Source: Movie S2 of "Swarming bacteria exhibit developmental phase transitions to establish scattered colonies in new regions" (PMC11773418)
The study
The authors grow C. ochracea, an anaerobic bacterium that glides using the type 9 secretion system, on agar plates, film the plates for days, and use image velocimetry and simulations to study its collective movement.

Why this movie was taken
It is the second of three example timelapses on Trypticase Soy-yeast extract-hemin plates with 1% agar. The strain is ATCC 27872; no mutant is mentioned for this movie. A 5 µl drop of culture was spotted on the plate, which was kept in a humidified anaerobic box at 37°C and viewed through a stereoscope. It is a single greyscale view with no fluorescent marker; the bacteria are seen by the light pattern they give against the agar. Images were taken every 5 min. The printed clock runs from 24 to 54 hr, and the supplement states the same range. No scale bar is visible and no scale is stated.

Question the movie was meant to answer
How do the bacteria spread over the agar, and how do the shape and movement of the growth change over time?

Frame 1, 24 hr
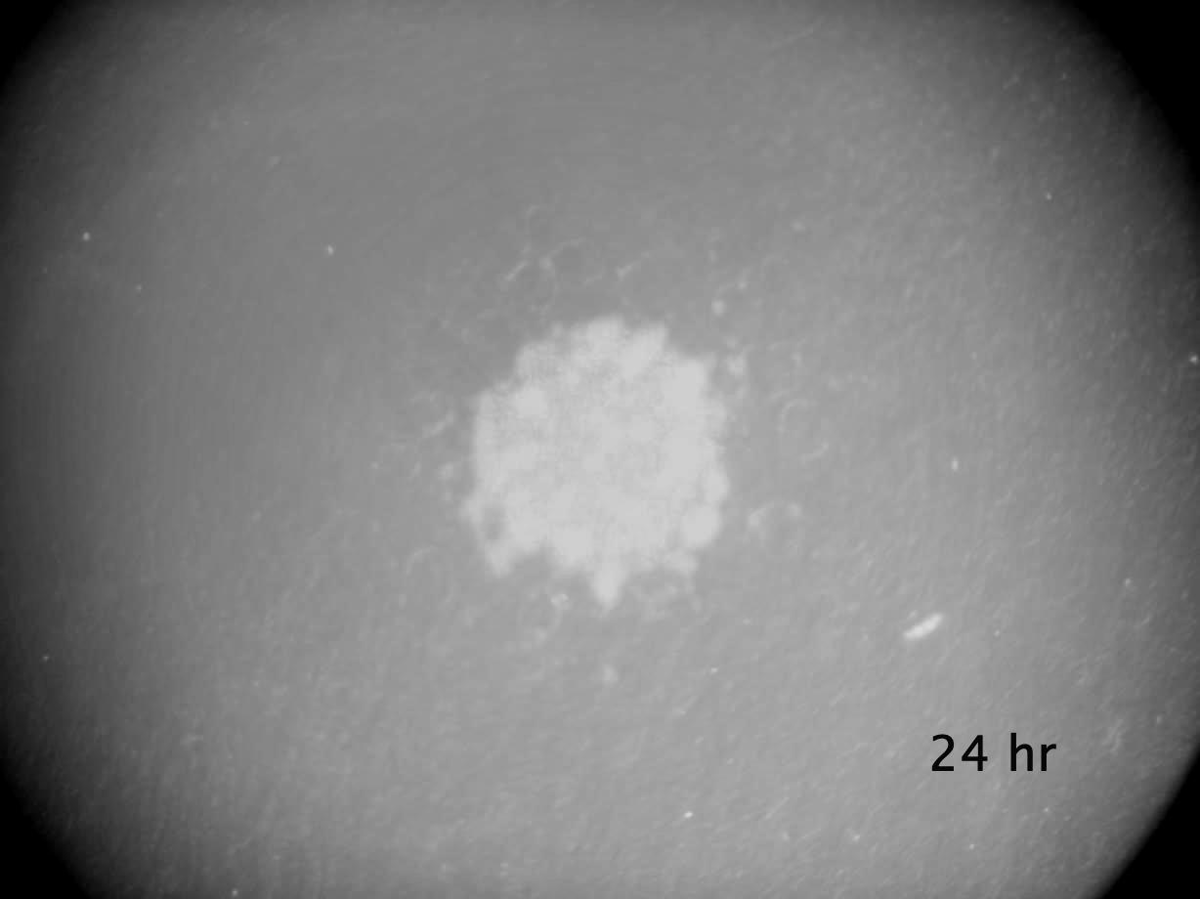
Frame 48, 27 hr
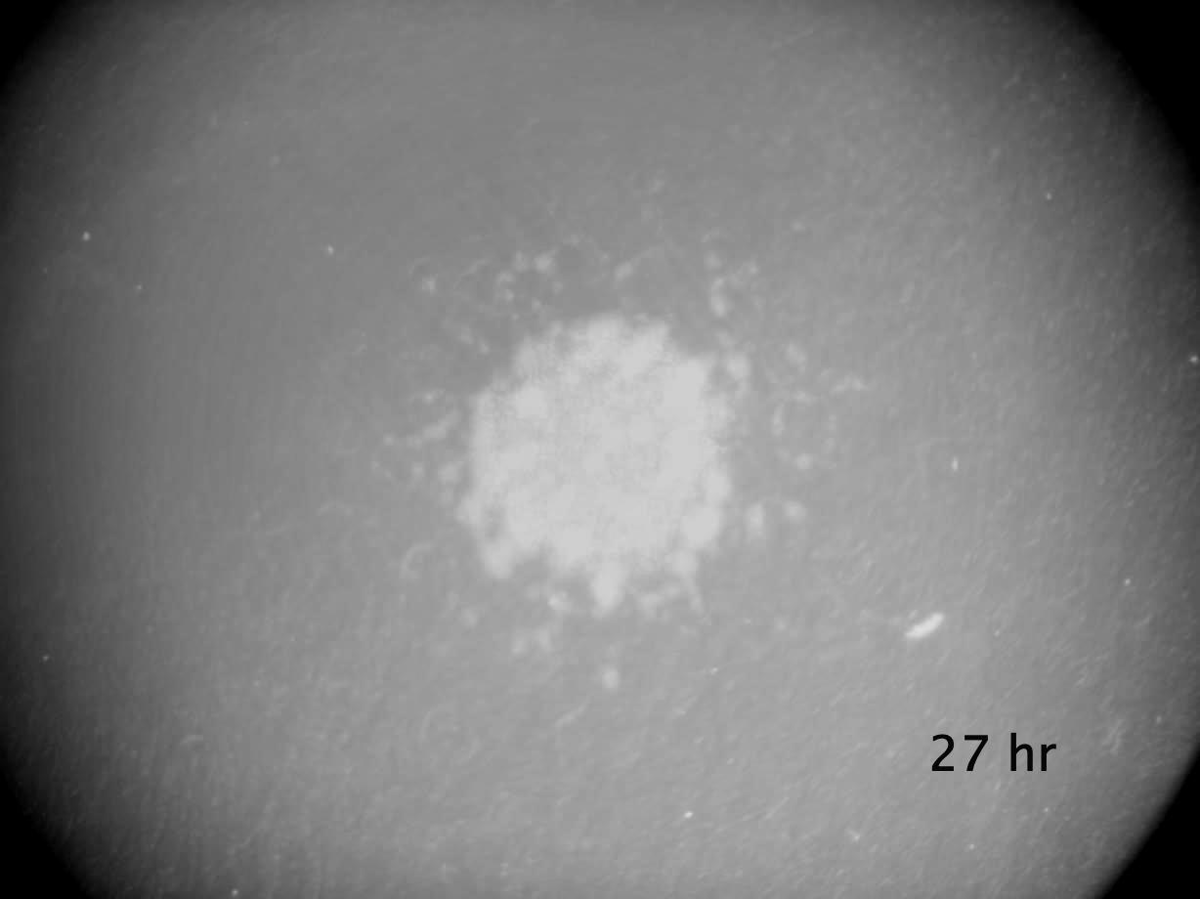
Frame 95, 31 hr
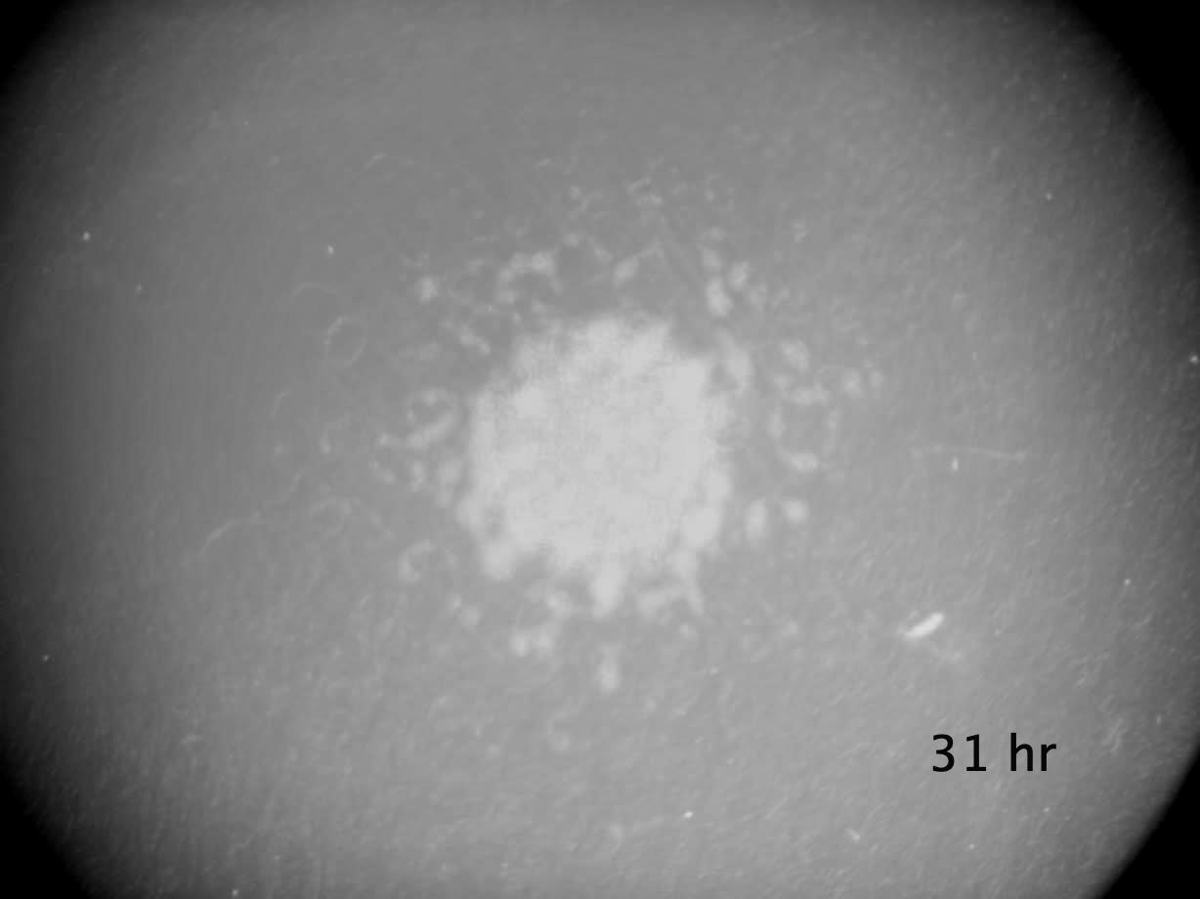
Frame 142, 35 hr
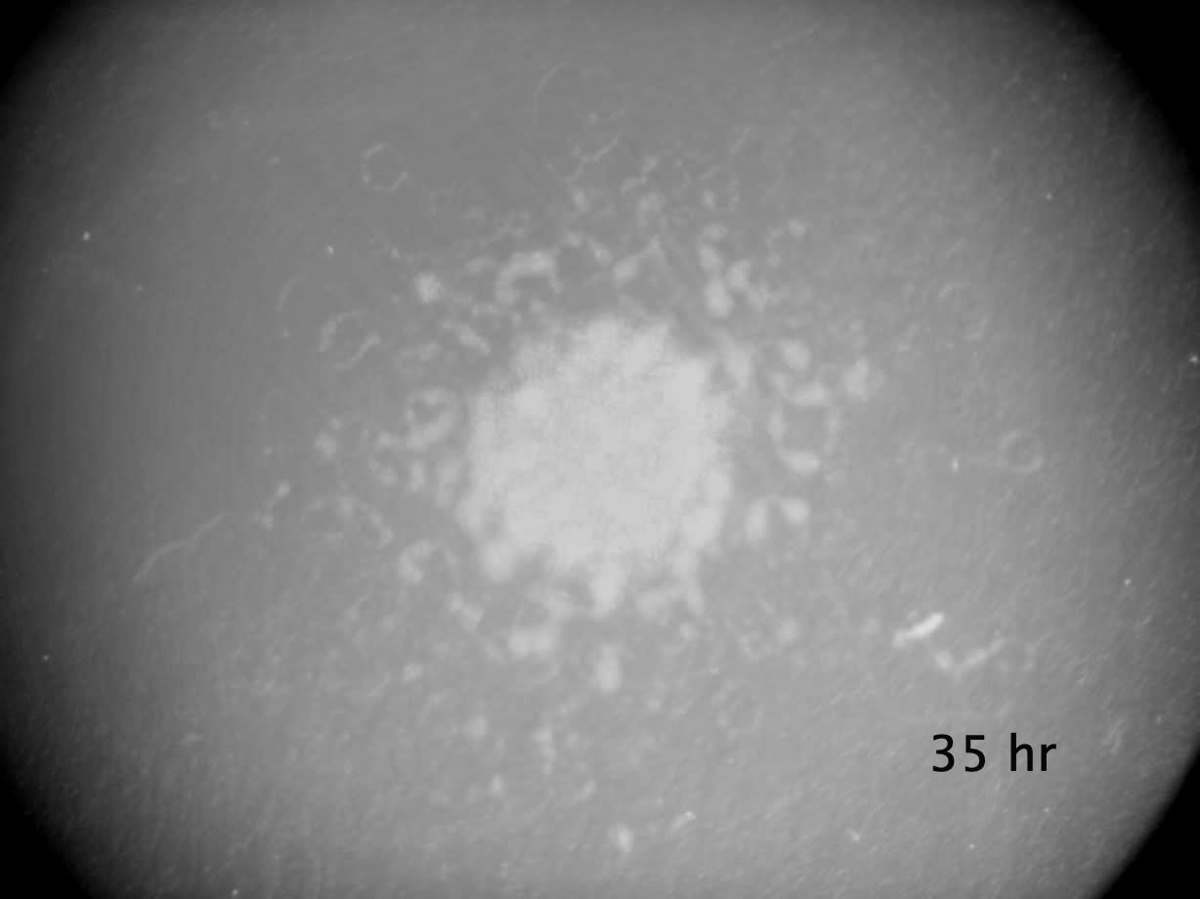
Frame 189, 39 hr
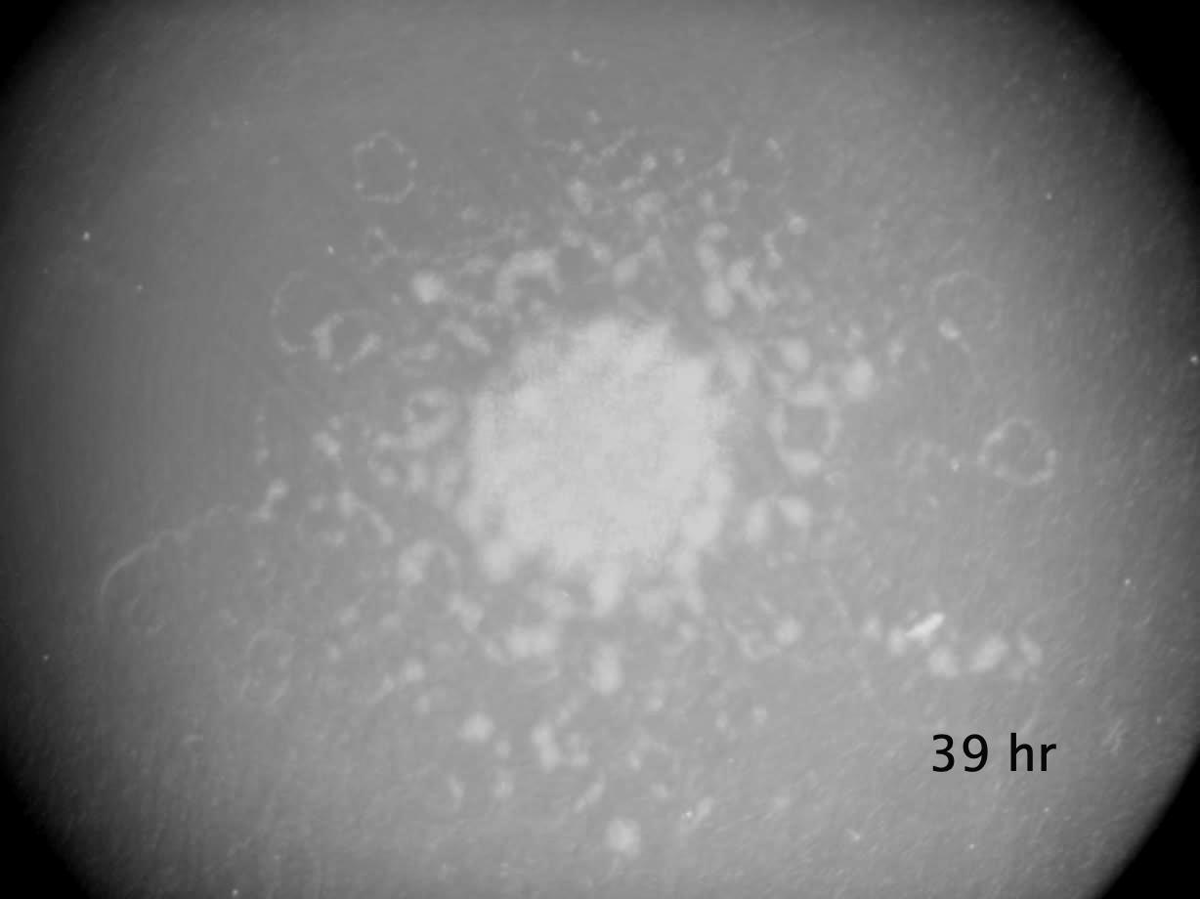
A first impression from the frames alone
A straight strand stops, then switches abruptly to tight circling at its tip. Seen: the strand runs almost straight, its outer end reaches its limit by about frames 85-96, and a tiny loop appears at that same place around frames 117-127. The ring then widens around a nearly fixed centre while the straight part fades. A constant left-turning bias should have bent the whole strand, but the straight part shows no curvature comparable to the ring. Inference: the group may change state, from a guided straight column to a free vortex, when its leading cells stall, reach a critical density or lose a guiding cue in the agar. This goes beyond 'gliders turn left'.

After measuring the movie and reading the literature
Sideways-moving bacterial front sprouts a spreading ring
What looks like a straight strand of bacteria that stops and starts circling is, in this one event, a line moving sideways, from whose end a ring spreads outward with little visible rotation.

Tests not run come first: no census of rings against front ends and random positions, no single-cell imaging, no map of the agar surface. The account below is one event.

On the right flank of this Capnocytophaga ochracea swarm a thin strand does end at a fixed point and then produce a small loop that grows into a ring. It is well above noise and is not drift or splicing.

The movement differs from the first reader's account. The strand is a front moving sideways: its position at x=970 falls from y=426 at frame 21 to 450 at frame 96, slowing as it goes, and the authors' velocity lines lie mostly across it, though not at its two ends. Faint signal also lay beyond the end at frames 61-73, and a separate faint front moves on later. By eye this looks like one front that broke; my trace always shows a gap, so the break is unproven.

The end brightened from about frame 58, long before a bump appeared beside it at frames 100-104. Two lobes closed into a ring whose centre moved about 3 px while its radius rose from 7.5 to 32 px. Bright patches moved by at most 6 degrees per 10 frames and the authors' lines point outward. So the visible motion is radial expansion. In the reader's favour, the strand straightens rather than bends before the loop forms, and the paper says fireworks rotate as they expand, which circling cells inside a uniform ring could do unseen here. What triggers the ring is untested.

The paper already names the parts: Fig 3 shows fireworks, waves and flowers, and waves turning to flowers with 'breaks in the plane of movement'; the text says some waves reverted to radial-like expansion. Figs S5 and S7 plot this timelapse. This event fits that class. Fig 5 and Movie S8 remained unopened. The nearest other paper opened, on gliding cyanobacteria, describes comets and disks that rotate in place.

What is left is where rings start. By eye, 8 of 12 ring starts in the three timelapses lie at or behind the outer end of a front, but most are 20-40 px away, 2 have no clear front, and only 3 of the 6 windows chosen for the ring alone fit. That is a weak lead, not a finding.

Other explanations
(a) Straight column led by a tip that stalls and becomes a vortex (first reader). For: the end stays at one x for about 16 frames, curvature does not rise beforehand, velocity lines are diagonal at the end at f82. Against: sideways motion of the strand, signal beyond the end, radial growth with little pattern rotation. About 8%; single cells not resolved.
(b) Curling of the front's free end into a closed ring. For: the paper's counter-clockwise bias for this timelapse (6059 vs 3258). Against: the focal ring opens as two lobes and does not wind further. About 20%, overlapping the best explanation.
(c) A seed microcolony or surface spot at that place, not caused by the front. For: brightening from about frame 58, roughly exponential (doubling 13-22 frames depending on window); raw background texture there (-4 to +7 against field SD 1.8); 2 rings without a clear front. Against: the spot is on the end of the strand. About 15%.
(d) Agar groove guiding the strand: sideways travel of about 25-30 px argues against a fixed groove; the surface was not mapped and pinning at one point is not excluded. About 5%.
(e) Outer signal was always a separate front. For: the gap in the trace. This removes the 'break' but not the radial burst. About 40%.
(f) Drift, focus jump or splice: not supported.

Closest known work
PMC11773418 (source; opened): the nearest. Same organism and movie; reports waves, fireworks and wave-to-flower transition with breaks. Left over: where on a front a ring starts.
PMC10581220 (passages opened): gliding cyanobacterium Leptolyngbya; comet-like clusters and rotating disks, and a cited proposal that disks form by self-tracking of comets. Nearest to the first reader's idea, but those disks rotate in place and this ring expands. It also cites F. johnsoniae vortices with counter-clockwise preference.
PMC12239597 (passages opened): T9SS motor direction in F. johnsoniae; no wave-to-ring event in those passages.
PMC8365994 and PMC2268691 (not opened; abstract openings only): migrating clusters and flagellar vortices; leads only.

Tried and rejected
Tip-led column: disfavoured by y-time plots and the authors' vectors. Circling of the bright pattern: not found; the measure was not checked on a known rotating ring, so it cannot exclude rotation of a uniform ring or of cells. Drain of strand into ring: not seen. Break of a continuous front: seen by eye only, the trace does not confirm it. 'Always the left end of the front' (in my first version): dropped, never measured. Outer-box brightness: not used, dominated by a clipping floor. End-tracking is noisy before frame 65 and jumps at f89 (1039); one strand fit is poor (f61, rms 2.4 px). Doubling time depends on the window, so no growth rate is claimed. Searches found no match for rings starting at front ends; that is not proof of absence.

